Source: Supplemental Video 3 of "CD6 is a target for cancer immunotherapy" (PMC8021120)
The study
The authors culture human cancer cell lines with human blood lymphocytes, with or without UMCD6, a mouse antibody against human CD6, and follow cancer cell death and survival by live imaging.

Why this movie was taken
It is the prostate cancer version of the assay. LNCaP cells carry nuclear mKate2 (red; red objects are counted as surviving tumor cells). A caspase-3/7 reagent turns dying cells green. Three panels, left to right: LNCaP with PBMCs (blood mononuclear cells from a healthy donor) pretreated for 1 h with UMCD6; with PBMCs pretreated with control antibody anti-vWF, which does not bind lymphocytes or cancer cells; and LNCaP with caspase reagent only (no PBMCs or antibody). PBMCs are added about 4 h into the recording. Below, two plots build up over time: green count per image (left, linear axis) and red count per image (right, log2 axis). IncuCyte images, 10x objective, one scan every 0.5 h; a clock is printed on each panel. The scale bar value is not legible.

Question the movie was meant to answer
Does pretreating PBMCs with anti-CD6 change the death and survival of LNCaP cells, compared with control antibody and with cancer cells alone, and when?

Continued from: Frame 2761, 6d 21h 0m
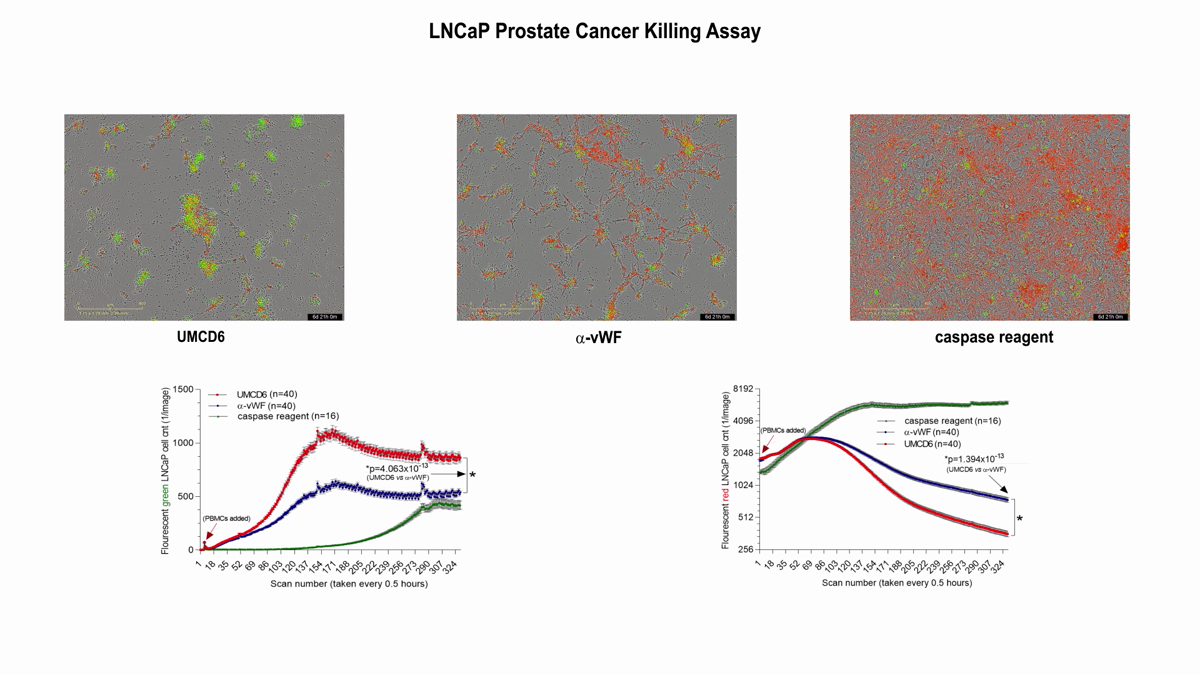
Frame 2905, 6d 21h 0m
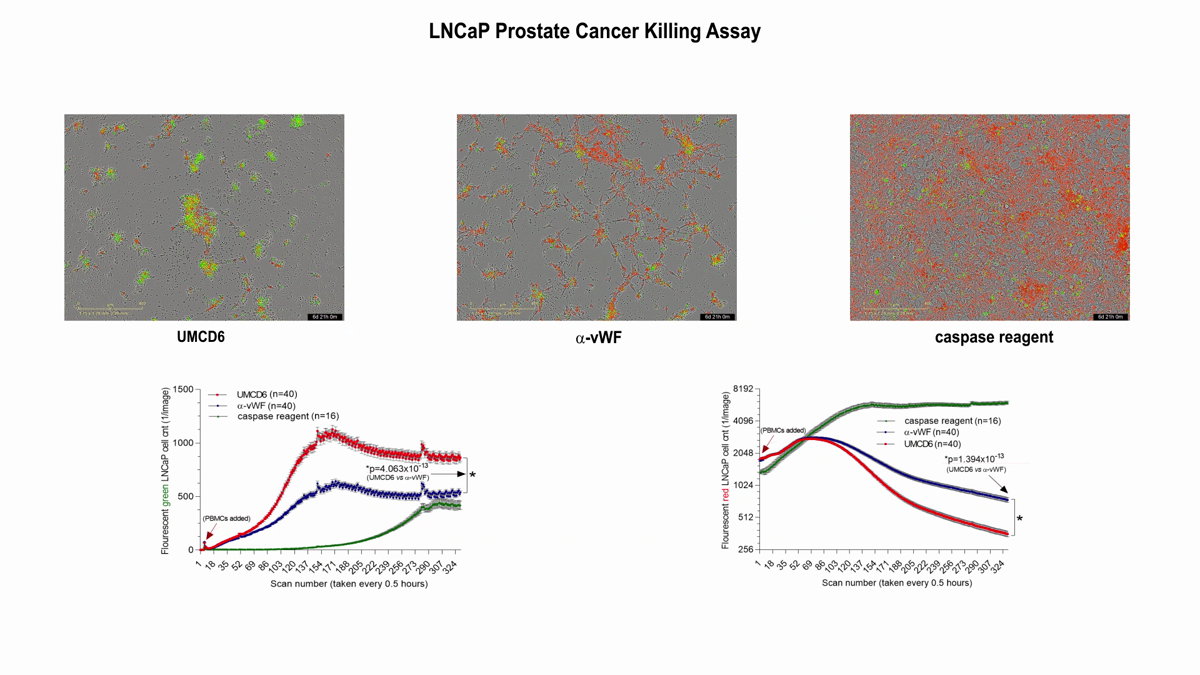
The cells show no new behaviour here, because the printed clock stays at 6d 21h and the recording is held on its last scan. The unchanged clusters, strands and caspase-3/7 signal therefore say nothing about whether killing has stopped. Both co-culture mKate2 curves were still sloping down when they ended, so the lymphocytes had probably not finished.

The answer stands: UMCD6-pretreated PBMCs kill LNCaP cells faster than control-treated ones from about 30 h on the clock and leave about half as many survivors. Two limits remain. No well shows LNCaP with UMCD6 but without PBMCs, so this movie alone cannot exclude a direct effect of carried-over antibody on the tumor cells; later work reports that UMCD6 does not bind cancer cells (PMC10821976), which makes that unlikely. The donor's lymphocytes are also presumably HLA-mismatched with LNCaP, so some of the killing in both co-cultures may be an alloreactive response that UMCD6 amplifies. Mismatch is probably not the whole story, since UMCD6 also promotes killing of patient tumor organoids by their own lymphocytes (PMC13504316).

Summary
LNCaP cells divide while PBMCs, first visible between 2 and 3 h on the printed clock, gradually begin killing them. mKate2 reports surviving tumor cells and the caspase-3/7 reagent reports apoptosis. From other work, UMCD6 clears CD6 from the lymphocyte surface within about 6 h and raises the cytotoxicity of CD8+ T and NK cells (PMC10821976, PMC13504316), although these frames do not identify the killers.

Until about 30 h, the UMCD6 and anti-vWF co-cultures behave alike: apoptosis rises slowly and the tumor still grows, after an early slowdown. Caspase counts then diverge. Survivors plateau near 2,800-2,900 per image from about 34 h and decline from about day 2, faster with UMCD6. Caspase counts peak during days 3 to 4, near 1,080 versus 610, then sag as corpses probably fade and targets run out. Loss slows from about day 4. By 6d 21h, about 360 survivors per image remain with UMCD6 and 750 with anti-vWF. Unopposed cells grow more than fourfold, plateau near 5,700–6,000 from about 3 days, and develop late, PBMC-independent apoptosis.

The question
Yes: UMCD6-pretreated PBMCs kill more LNCaP cells than control-treated PBMCs. The movie answers the effect and timing clearly, but the mechanism only partly. Caspase curves have separated by 1d 20h 30m, while survivors still nearly match. By 2d 12h 30m survival also differs, and by 4d 13h 30m it is nearly twofold lower with UMCD6. The gap persists to 6d 21h, when the plots mark both readouts as significant.

Cancer cells alone keep most of their numbers, so loss depends on co-culture. Late caspase counts are less specific. The UMCD6 field shown lost LNCaP cells along one edge when PBMCs were added, so its pattern is less reliable than the averaged counts. Donor number and the nature of n=40 are not shown, and LNCaP with UMCD6 alone is missing.

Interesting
1. Tumor growth slows sharply at 7-13 h, before much caspase signal, and stalls again from about 34 h while caspase counts are only a few hundred. Lymphocyte cytokines such as interferon-γ may slow division before killing dominates. Confidence is moderate to low, because handling and uncounted deaths could contribute. Conditioned medium, cytokine blockade and tracking of individual divisions would test this.

2. UMCD6's advantage starts late and largely fades: survivors are lost at about 2.9% versus 1.7% per hour around day 3, but about 0.9% versus 0.7% per hour at the end. CD6 loss may amplify an activation phase without preventing later exhaustion. Return of CD6 is a less likely cause, since it is reported to take 1–2 weeks (PMC13504316). The timing is well supported; the cause is a guess. Re-dosing UMCD6, adding fresh PBMCs or fresh tumor cells, and following CD6, activation and exhaustion markers on sorted T and NK cells would separate lymphocyte failure from target resistance.

3. Some LNCaP cells persist in clusters and strands, but the UMCD6 field's central cluster turns caspase-positive from early in the sixth day. Clustering may delay lymphocyte access rather than confer lasting resistance. Cancer cells alone also accelerate their apoptosis at that time, so culture stress could explain it instead. Confidence is low, since this is one field. Labelled lymphocytes, confocal imaging, and dispersing and rechallenging survivors, with CD166 and CD318 measured, would test it.

